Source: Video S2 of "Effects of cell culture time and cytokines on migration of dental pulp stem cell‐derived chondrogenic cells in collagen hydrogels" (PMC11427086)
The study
The authors differentiate human dental pulp stem cells into chondrogenic cells as pellets, dissociate the pellets, and film the cells inside collagen hydrogels or on culture dishes. They test how culture time, substrate and the cytokines IL-1β and TNFα relate to cell motility.

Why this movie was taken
It belongs to a comparison of cells on a stiff culture dish coated with type II collagen and cells inside soft type II collagen gel. The caption says coated dish, but the paper's text and figure legend disagree on which videos show dish or gel, so the substrate is not certain. Filming began after about 1 day of culture; no cytokine treatment is mentioned for this comparison. Images are greyscale transmitted light, with no fluorescent marker described. The blue line is the tracked path of one cell and the blue dot its current position. Single panel, 36 frames; the methods give one image every 5 min for 3 h at 37°C. No clock or scale bar is printed.

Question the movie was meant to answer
How does the tracked cell move over time, and what do its shape and processes do as it moves?

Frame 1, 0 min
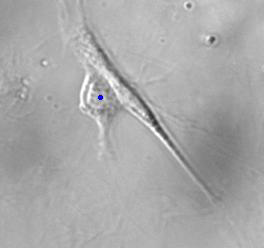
These are human dental pulp stem cell-derived chondrogenic cells, freed from their pellets and now gripping type II collagen, the main fibrillar collagen of cartilage. In mesenchymal cells generally, movement comes from actin polymerisation pushing out protrusions, integrins anchoring them to matrix, and actomyosin pulling the body forward and releasing the rear. How stiff and how confining the matrix is shifts that balance, and this is what the comparison of dish and gel probes.

At the start, two cells lie in close contact. The tracked cell has a compact, granular body wedged against its neighbour's flank. It extends one short, tapering process that frays at its tip, probably where it holds the matrix; its free side is bounded by a thick, bright, ridge-like margin, suggesting a raised or folded edge. The neighbour is a long spindle drawn out into a thin, straight process, a shape that suggests tension between distant anchorage points. Where one cell ends and the other begins is unclear, so they could be adhering or merely overlapping.

The surroundings are smooth, like those in the study's movie labelled coated dish and unlike the mottled matrix filling the two labelled gel. A flat coated surface is therefore more likely, though the paper's labels conflict, and the faint strands around the spindle are more likely thin protrusions or retraction fibres than gel fibres. The tracked cell looks attached but only weakly polarised, and one frame cannot say whether its process is leading or trailing.

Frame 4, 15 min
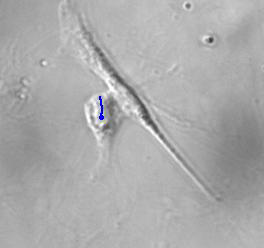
The tracked cell has polarised and begun to crawl, with its tapering process as the leading end. The process tip advances throughout the interval and then bends away from the neighbour, which fits actin-driven extension with new grip on collagen. The marked centre follows in uneven steps. The first step comes while the cell's outline hardly changes, so it may be the nucleus and cytoplasm shifting forward inside the cell, or just tracking placement.

The rear lets go last. Its pointed end stays stretched along the neighbour's flank through 10 min, then shortens and rounds up by 15 min. This abrupt change suggests adhesions failing under actomyosin tension, with elastic recoil. The thick margin noted earlier was probably part of this taut trailing edge, since it shortens along with it.

Separation is incomplete: the tracked cell's flank still meets the neighbour, by adhesion or overlap. The neighbour's long thin process holds its tip in place, so the tracked cell's advance is not shared drift.

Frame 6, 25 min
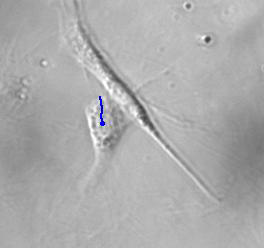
The tracked cell keeps crawling along its leading process, but it now stretches rather than hauls its whole body. The process lengthens and curves further from the neighbour, and its base broadens as granular cytoplasm moves forward into it. The rear advances less, so the rounded body becomes a longer wedge. The marked centre moves in two small, similar steps, more slowly overall than in the first 15 min. This fits front extension and forward flow of the cell body continuing after the rear's recoil, with the remaining attachments probably acting as a brake.

One such attachment may be the flank facing the neighbour, which is drawn into a corner where the two cells meet, as if under tension; overlap remains possible. The cell's softer shading suggests flattening, though a small focus change could contribute.

The neighbour keeps its long process tip in place. A fine strand at its far side becomes clearer, either a thin protrusion or a collagen fibre coming into focus or under tension.

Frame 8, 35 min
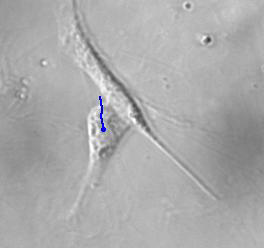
The tracked cell now puts most of its effort into its front: the leading process gains length in both 5-min steps, while the marked centre barely moves until 30 min and then takes a larger step forward. Extension outpacing the body fits actin-driven growth ahead of actomyosin pulling. By 35 min the process has split unequally into a long, slender prong and a short, blunt stub on the side facing the neighbour. The long prong probably has the better grip on collagen, and the stub may be a stalled or retracting part of the front.

The flank corner stays at the neighbour while the margin between it and the process becomes a longer, straighter edge. This strengthens the case for adhesion under tension, though overlap isn't excluded.

The neighbour shifts slightly toward the tracked cell, and its long process thins near the body, with little movement at its tip. One fine strand on its far side breaks up and disappears, more like a retracting protrusion than collagen, unless it left focus.

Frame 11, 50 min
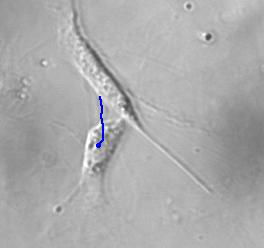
The tracked cell rebuilds its front while its body keeps crawling. By 45 min two divergent branches have formed, the longer one curving away from the neighbour; by 50 min that prong looks shorter and thinner, and a broad, faint sheet fills the front nearer the neighbour. Actin assembly has probably shifted into this sheet, so the earlier guess that the long prong had the better grip now looks weaker. A dark bead at its end could be a retraction swelling or a passing particle.

The marked centre advances in fairly even steps, turning slightly toward the prong at the end. The rear peak disappears between 45 and 50 min, opening a clear gap and leaving one corner attached to the neighbour.

After 40 min the neighbour's process tip is no longer stationary: it pulls back as its body shifts the opposite way. The tracked cell's corner follows it, favouring adhesion under tension over mere overlap.

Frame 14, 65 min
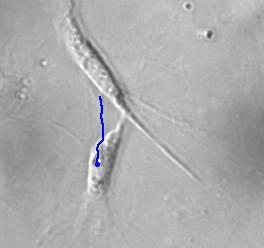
The tracked cell settles the competition at its front: it withdraws the long prong and commits to the broad sheet. By 55 min the bead has come back close to the cell body along with the shrinking prong, and by 60 min both are gone, so a retraction swelling, or debris stuck to the tip, now fits better than a passing particle. The faint sheet lengthens through 60 min while the marked centre creeps, then the centre takes a much larger step by 65 min. This fits new front adhesions giving actomyosin something to pull against. Faint streaks fanning ahead at 65 min could be thin protrusions or collagen fibres.

The body narrows as its rear corner, still joined to the neighbour, is drawn into a thin tether. That stretching strongly supports true adhesion. The neighbour also contributes: its process tip retracts steadily and its granular body moves the opposite way, leaving the junction at the base of its process.

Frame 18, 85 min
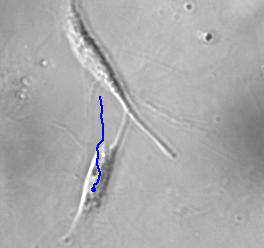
The tracked cell now gathers its spread front into one process and slows down. At 70 min several strands still fan ahead; by 75 min they draw together, and by 80 min a single long, curved process leads on the side away from the neighbour. "Commits to the broad sheet" was therefore premature: the sheet was transient. By 85 min the new process has shortened and straightened and ends in a small knob, which suggests contraction after partial loss of grip.

The marked centre takes two large steps, then two smaller ones as it turns toward this process. The tether lengthens, thins and straightens, yet its junction hardly moves. This rear anchorage may act as a brake, though weaker front traction could also explain the slowing.

The neighbour's process tip keeps withdrawing, and the process becomes shorter, thicker and blunt-ended while the body shifts the other way. This fits the retraction of a trailing tail, with the tracked cell still attached to it.

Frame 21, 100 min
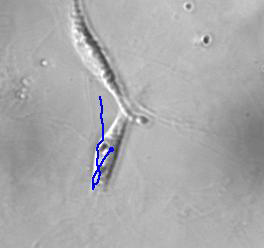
The tracked cell reverses direction: its front loses hold and its contents move back toward the neighbour. The marked centre turns back by 90 min, while the leading process is still extended but fainter. By 95 min that process is gone, leaving a blunt end, and the centre makes its largest return step. A dark spot inside the cell moves the same way, so this is not just tracking placement.

The tether broadens from 90 min and fills with granular cytoplasm by 100 min, while the blunt former front stays nearly still from 95 min. This fits front adhesions failing and actomyosin drawing the body toward its firmer anchorage. The broadening could also include new protrusion, a true polarity switch. The tether suspected as a brake now looks like the anchor toward which the cell is drawn.

The neighbour's tail shortens slowly through 95 min, then collapses by 100 min into a beaded, knobbed stub, suggesting final release and recoil. Its junction with the tracked cell survives.

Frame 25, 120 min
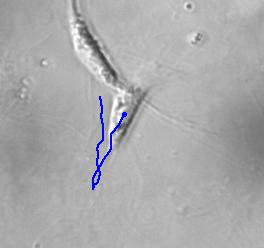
The tracked cell has probably reversed its polarity: the old tether end becomes a broad new front and the old front becomes the tail. A fine strand heralds this. It is a short stub beyond the junction at 100 min, grows steadily away from both cells through 110 min, and merges by 120 min with faint ruffle-like material ahead of the widened junction corner, now filled with granular cytoplasm. Passive recoil toward an anchor would not produce this outward growth, so new actin-driven protrusion is likely. Which cell sends out the strand is unclear, since the neighbour is also retreating from the same spot.

The marked centre takes two shorter steps to 110 min, while the blunt end withdraws, then two about half as long again as the cell turns past the neighbour's retreating tail. The tracked cell ends about a third as far from its starting point as at its farthest.

The neighbour's beaded stub shrinks to a small knob by 105 min, so the collapse at 100 min was not quite final, and its tapered end shortens further. The cells still touch, so their junction is itself shifting rather than serving as a fixed anchor.

A round particle well ahead of the strand starts to move toward the cells, beyond its earlier small wandering, while other particles stay still. No strand visibly joins it, so the cause is open.

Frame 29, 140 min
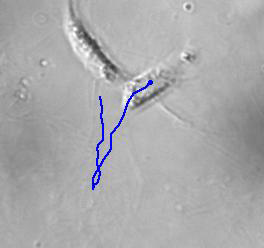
The tracked cell now crawls persistently behind its new front, so the polarity reversal looks real. Recoil toward the neighbour would have stopped at the junction, but the cell passes it and turns away, and its return trip becomes net displacement from the start. The old front, now a tail, shortens sharply by 125 min, probably as adhesions fail under actomyosin tension, and is a blunt rear by 140 min. The marked centre keeps moving in sizeable steps, the last the shortest, as the granular, ruffle-like front lengthens and broadens.

The round particle ahead, already moving inward, keeps approaching this front, most by 140 min, while another farther off stays put, so the whole field is not drifting. Thin protrusions could be drawing it in: in other cells, particles bound to filopodia or retraction fibres ride actin retrograde flow inward (PMC2518865). No strand clearly joins it during the approach, so local drift of a loose body remains possible. The long side strand moves with the cell at its near end but hardly at its far end, suggesting an anchored fibre or process.

The neighbour draws away and its near end rounds up, leaving only a thin bridge to the tracked cell's rear. The contact is being stretched rather than released.

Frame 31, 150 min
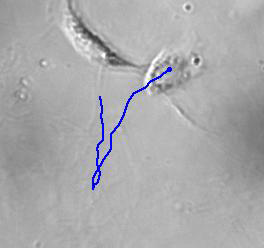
The tracked cell keeps crawling away from its neighbour, and its rear now catches up with its front. The marked centre takes two similar, moderate steps in nearly the same direction. The rear advances further in the first step than in the second, so the elongated wedge shortens into an oval with a broad, bright, curved rear edge. This fits actomyosin retracting and rounding the rear while actin-driven protrusion continues ahead, where a faint, granular front reaches the round particle by 150 min. That particle changes course, moving outward on the cell's far side by 145 min and then staying put, so the arriving front is probably pushing or carrying it now. This does not tell us what moved it toward the cell earlier; pulling and local drift both remain possible.

The neighbour's rounded near end is drawn out by 145 min into a cone, and the bridge from its tip lengthens further by 150 min, thinning and fading near the tracked cell. The junction is probably carrying the tracked cell's pull, although the neighbour could also be extending its own process. It apparently holds, without stopping the advance.

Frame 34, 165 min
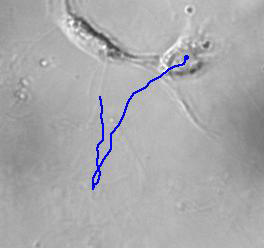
The tracked cell keeps crawling but turns: its front spreads into several thin protrusions, and the body then follows a new heading. The marked centre takes three similar steps; the first two nearly hold course, and the last bends sharply toward a new protruding corner. A faint strand grows from that corner by 160 min and is clearer by 165 min, with other thin spikes fanning ahead. New actin-driven protrusions probably compete here, with contraction following the better-anchored side.

The round particle at the front advances with the cell, most in the turning step, so it is probably stuck to the cell rather than drifting. A second particle, motionless for most of the movie, edges toward the cell as the new strand reaches it, so the strand has probably gripped it and is pulling.

The bridge no longer seems about to fail: it extends with the advancing rear and opens into two or more strands by 160 min. Stretching can produce such strands, but the neighbour's near end also shifts slightly after the cell, so active extension of its own process is plausible.

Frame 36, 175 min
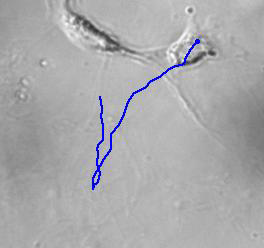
The tracked cell now crawls steadily on its new heading, so the turn at 165 min was a real steering decision. The marked centre takes two similar steps toward the protruding corner, which fills into a bright cone whose tip reaches the particle beyond it. That particle hardly moves further but does not spring back, so the protrusion probably still holds it; a firm grip there would also let the cell pull itself forward. Actin-driven extension has probably won at this corner, with actomyosin drawing the rear after it.

The dark particle beside the former front moves outward, then swings back along the flank to join the cell's dark margin by 175 min. This fits a particle stuck to the cell and carried rearward by cortical flow or by the withdrawal of a losing protrusion.

The bridge lengthens into a fan of strands, and the neighbour's near end tapers and shifts the same way as the tracked cell, consistent with shared tension or active extension. The long side strand straightens but no longer follows the cell closely, suggesting a taut fibre or retraction fibre left behind.

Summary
The tracked chondrogenic cell crawls by extending a process, gripping collagen, drawing its body forward and releasing its rear. Actin assembly, integrin adhesion and actomyosin contraction probably drive this cycle, as in other mesenchymal cells, but none is labelled here. From 0 to 35 min, the cell followed its leading process away from its neighbour while one corner stayed joined to it. From 35 to 85 min, it tried several fronts in turn (a long prong, a broad sheet, a curved process) as the corner stretched into a tether. From 85 to 100 min, the front collapsed and the contents moved back toward the neighbour, whose own tail was retracting. A fine strand then grew out beyond the junction (100–110 min), and by 120 min the tether end had probably become a new front. The cell then passed the neighbour and crawled away steadily to 150 min, trailing a bridge of strands. At about 165 min it turned toward a newly protruding corner and held that heading to 175 min.

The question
The movie answers the question partly. The path and shape changes are clear: outward movement to 85 min, reversal to about a third of that distance from the start by 120 min, then persistent travel with a turn at 165 min. Net displacement is about 40% of path length. The fastest 5-min step was the recoil at 95 min. Processes lengthened ahead of the body (25–35 min), competed (35–65 min), withdrew during reversal (90–95 min) and preceded the later turn (160–165 min). The body alternated between stretched wedge and compact oval as the rear caught up (15 and 150 min). Without a scale bar, absolute speed cannot be given. The smooth surroundings match the movie labelled coated dish rather than those labelled gel, but the paper's labels conflict, and one cell touching a neighbour cannot show how dish and gel differ.

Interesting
1. The tether to the neighbour apparently became the new front (100–120 min). In neural crest cells, N-cadherin contacts instead suppress protrusion and Rac1 at the contact and promote them at the free edge (PMC2913244). Here contact may anchor the rear and then help repolarise the cell, or the neighbour's tail retraction may have freed that site. I am moderately confident about the switch, but not its cause, nor which cell made the early strand. Laser-cutting the tether, or imaging actin and Rac activity with each cell's membrane labelled separately, would test this.

2. The junction survived stretching, reversal and the neighbour's tail collapse, and the late bridge opened into strands. This suggests true, tension-bearing adhesion. I am fairly sure of contact, less sure of its type. N-cadherin and membrane labelling, with cadherin blocking or bridge ablation, could distinguish junctions from overlap or retraction fibres.

3. Two particles may report what the protrusions pull on. One moved toward the cell from about 100 to 140 min, then travelled with its front and joined its flank by 175 min; with no strand seen joining it during the approach, drift of a loose body remains possible. The other stayed still to 145 min, then shifted toward the cell as a thin protrusion reached it, and the cell steered that way. I am moderately confident that the second was pulled, less so for the first. Collagen-coated and inert beads, with myosin inhibition, would test whether grip on such a body steers the cell.

